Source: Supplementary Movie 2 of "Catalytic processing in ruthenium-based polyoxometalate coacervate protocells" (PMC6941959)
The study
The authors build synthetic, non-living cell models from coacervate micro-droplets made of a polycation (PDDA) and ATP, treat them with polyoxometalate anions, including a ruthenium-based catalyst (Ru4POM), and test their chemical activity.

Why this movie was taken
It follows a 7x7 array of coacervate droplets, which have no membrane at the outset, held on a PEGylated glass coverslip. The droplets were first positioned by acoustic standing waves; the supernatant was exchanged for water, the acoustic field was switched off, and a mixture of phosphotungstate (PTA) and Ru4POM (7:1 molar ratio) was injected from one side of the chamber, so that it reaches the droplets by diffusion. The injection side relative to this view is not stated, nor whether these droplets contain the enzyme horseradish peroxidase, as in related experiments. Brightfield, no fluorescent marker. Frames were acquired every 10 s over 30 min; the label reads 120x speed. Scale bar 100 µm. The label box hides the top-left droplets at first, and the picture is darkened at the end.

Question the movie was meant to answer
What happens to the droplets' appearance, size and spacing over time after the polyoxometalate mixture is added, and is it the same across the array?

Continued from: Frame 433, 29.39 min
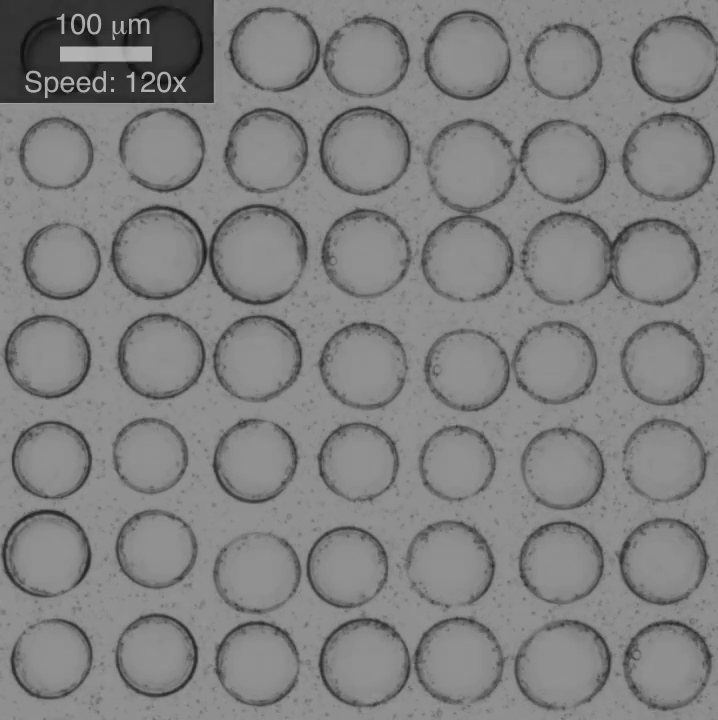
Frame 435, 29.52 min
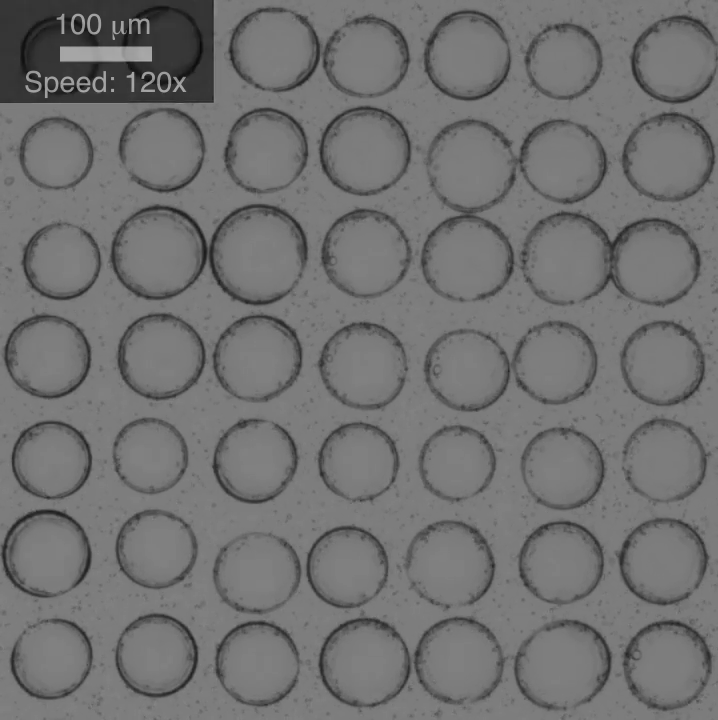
The protocells do not measurably change over these eight seconds: every visible skin still encloses one large lumen, and the thin residual coacervate and rim lumps keep their places while the fade-out continues. This interval is shorter than the 10 s between acquisitions, so it cannot show whether slow osmotic water entry continues or has stopped.

The touching pair keeps two outlines, so contact has not led to fusion. That persistence fits a crosslinked PDDA–polyoxometalate skin better than a bare liquid interface, though brightfield shows the skin's mechanical behaviour rather than its composition. The two largest protocells remain separated by a narrow gap and so do not test fusion. Brightfield also cannot separate the contribution of Ru4POM from that of phosphotungstate, or report any catalytic activity.

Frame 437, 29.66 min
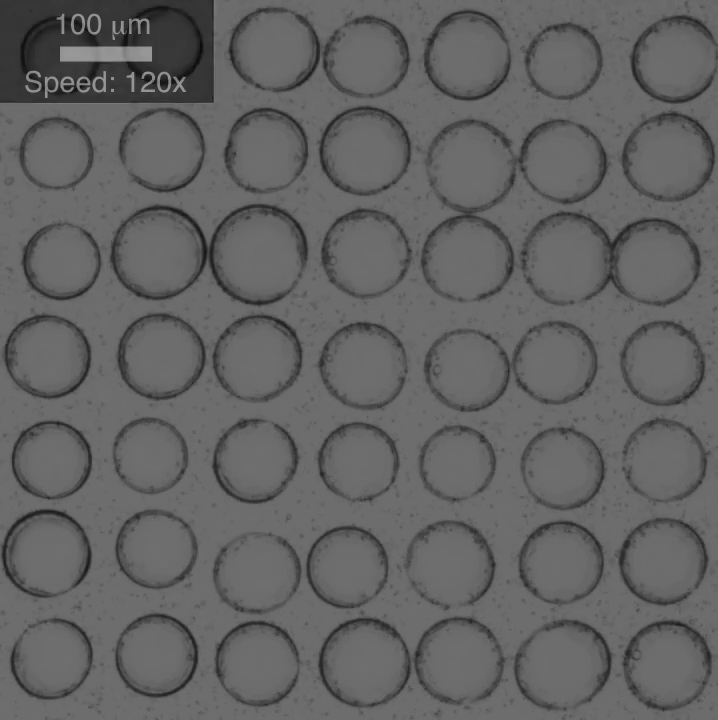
The protocells do not measurably change over these eight seconds. Each visible skin still encloses one large lumen, and the thin residual coacervate and rim lumps stay where they were while the fade-out deepens. At the last measurable swelling rate the widths would grow by only about 0.1%, so slow osmotic water entry and a steady size remain equally possible.

The touching pair still shows two outlines, and the two largest protocells keep their narrow gap. Only the pair in contact tests whether surfaces can merge, so the argument for a solid-like PDDA–polyoxometalate skin rests on that pair together with the early buckling.

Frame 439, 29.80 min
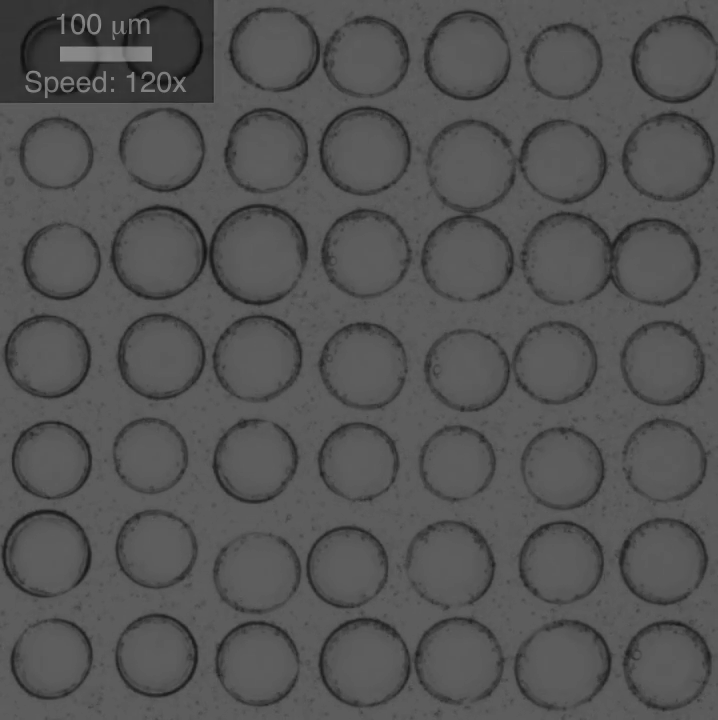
The protocells do not measurably change over these eight seconds. Every visible skin stays closed around one large lumen, with the thin residual coacervate and rim lumps in the same places, and the deepening fade-out is the only difference. Slow osmotic swelling would add only about 0.1% to the width in this time, so it remains neither confirmed nor excluded.

The touching pair keeps two outlines and shows no further flattening at the contact, so neither skin is visibly yielding to the other. Elsewhere a few neighbours are separated by only a few micrometres, in more than one row of the array. If inflation continued beyond the movie, these would probably be the next to touch, and their contacts would test more broadly whether PDDA–polyoxometalate skins resist fusion; here that evidence still comes mainly from one pair.

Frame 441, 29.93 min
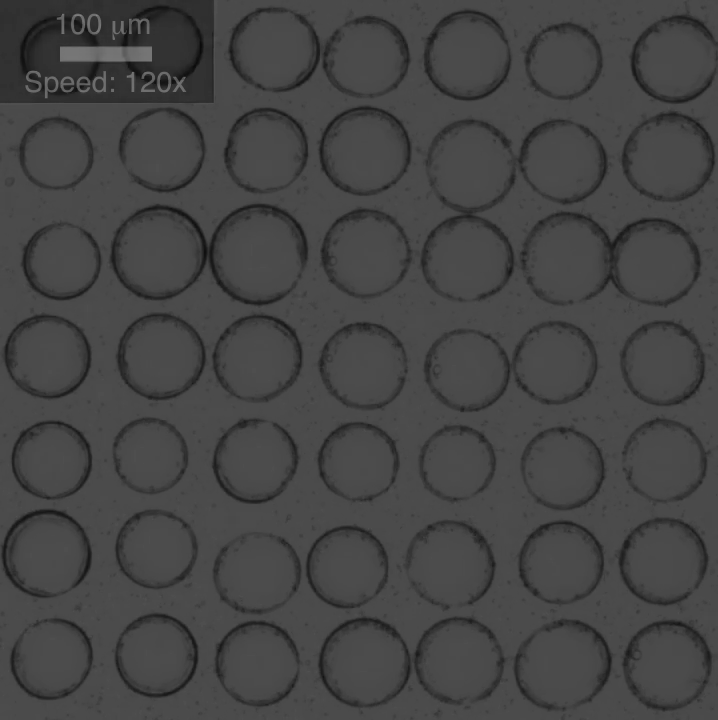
The protocells do not measurably change in these last eight seconds: each visible skin stays closed around one large lumen, the residual coacervate and rim lumps keep their places, and the touching pair keeps two outlines as the fade-out deepens. The movie therefore ends without showing whether slow osmotic water entry has stopped.

Across the half hour, the droplets have gone from about 55–75 µm of uniform coacervate to hollow, skin-bound bodies of about 80–106 µm. If they stayed near-spherical, that is almost a threefold gain in volume, so most of the final interior must be water taken up from outside rather than rearranged coacervate. A view from one direction cannot measure height: some flattening on the glass would make widening overstate inflation, while vertical growth, known in such arrays at lower phosphotungstate concentration (PMC6658542), would be missed. Still, the smoothing of crumpled skins and the growth of the lumens make water uptake, probably osmotic, the better explanation.

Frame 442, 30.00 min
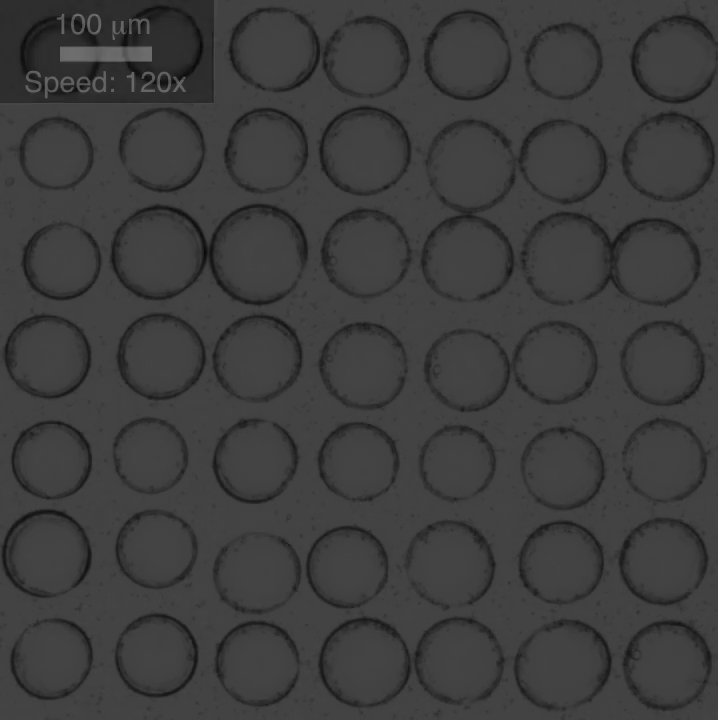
The protocells do not measurably change in these final four seconds: the skins stay closed around single large lumens, the thin residual coacervate and rim lumps keep their places, and the touching pair keeps two outlines. The interval is less than half the 10 s between acquisitions and only the fade-out advances, so it says nothing new about whether water entry has stopped.

The array therefore ends with the same form throughout: intact coacervate has become hollow, skin-bound protocells at nearly unchanged spacing, with gaps narrowed by swelling. The two sides differed mainly in timing, probably because polyoxometalate arrived from one flank, while individuals still differ in size and in how much inner coacervate remains. Phosphotungstate–PDDA crosslinking and osmotic water uptake best explain this sequence, but both are inferred from shape; brightfield without a comparison lacking Ru4POM cannot assign it a role or show catalysis.

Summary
These non-living protocells start as PDDA–ATP liquid droplets without a membrane, about 55–75 µm wide (0.00 min). Polyoxometalates probably displace ATP and crosslink PDDA at the surface. By 0.54 min the boundaries buckle like a solid-like skin, and droplets on the leading side have narrowed by 5–8%, almost all in the first ten seconds. From about 2.0–2.2 min, watery vacuoles open inside the coacervate and fuse, giving most protocells on the leading side one main lumen by about 6.3 min, and every visible one by 11.97 min; a few small vacuoles form late in the coacervate layer and then fuse too. Water entry, probably driven osmotically by displaced ATP held behind the skin, as in related work (PMC6658542), smooths and inflates the skins. By 15.78 min the lumens dominate but lopsided coacervate remains; by 28.84 min that layer is thin and widths are about 80–106 µm, a gain of about two-and-a-half to three-and-a-half times in volume if near-spherical. Estimated volume gain stays nearly steady until about 20 min and then falls, but no plateau is established before the fade-out. Composition, water flow and any Ru4POM activity are inferred or untested, since brightfield shows only form.

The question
The droplets change from uniform coacervate to skinned, vacuolated, then hollow protocells. On the leading side and in the middle they narrow briefly; all then widen, by roughly 35–55% overall. Relative centre spacing stays near 110 µm, so gaps narrow through swelling. The whole array shifts together by about 7 µm as the solution arrives and about 10 µm by 8.16 min, then hardly moves; spacing is unchanged. Every visible droplet converts, with one side lagging by half a minute at vacuole onset and one to several minutes in vacuole fusion. The movie answers clearly for appearance, size and spacing (0.00, 0.54, 4.35, 8.16, 15.78 and 28.84 min), but only partly for uniformity: the injection side is unknown, two droplets are hidden until the end, and final size is unsettled.

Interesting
1. Small and large droplets gain similar absolute width, about 24–33 µm, with no dependence on starting width, so small ones swell proportionally more. Water entry may be limited by skin area and permeability. Moderately sure; track all diameters over a wider size range and vary external osmolarity.

2. Fine particles between protocells become about three times as numerous in the first half minute and roughly twentyfold by 15.78 min, then level off. They may be PDDA–polyoxometalate precipitates from PDDA left in or released to the water. Particles gathered at or under the swelling rims could explain many rim lumps, but some lumps move with the rim, so material on the skin is not excluded. Sure of the increase, though focus affects the count; unsure of the cause. Label PDDA and take confocal stacks.

3. The oval protocell's length-to-width ratio falls from about 1.24 to 1.14 within half a minute, as its tips retract, and its outline stays irregular while the skin buckles. During inflation it falls again, from about 1.11 at 8.16 min to 1.05, yet the protocell does not fuse with the neighbour it touches. The skin may stretch or gain material while resisting coalescence. Sure of the shape change, but it is one pair and contact limits its length; test by micropipette aspiration and by pressing many pairs together.

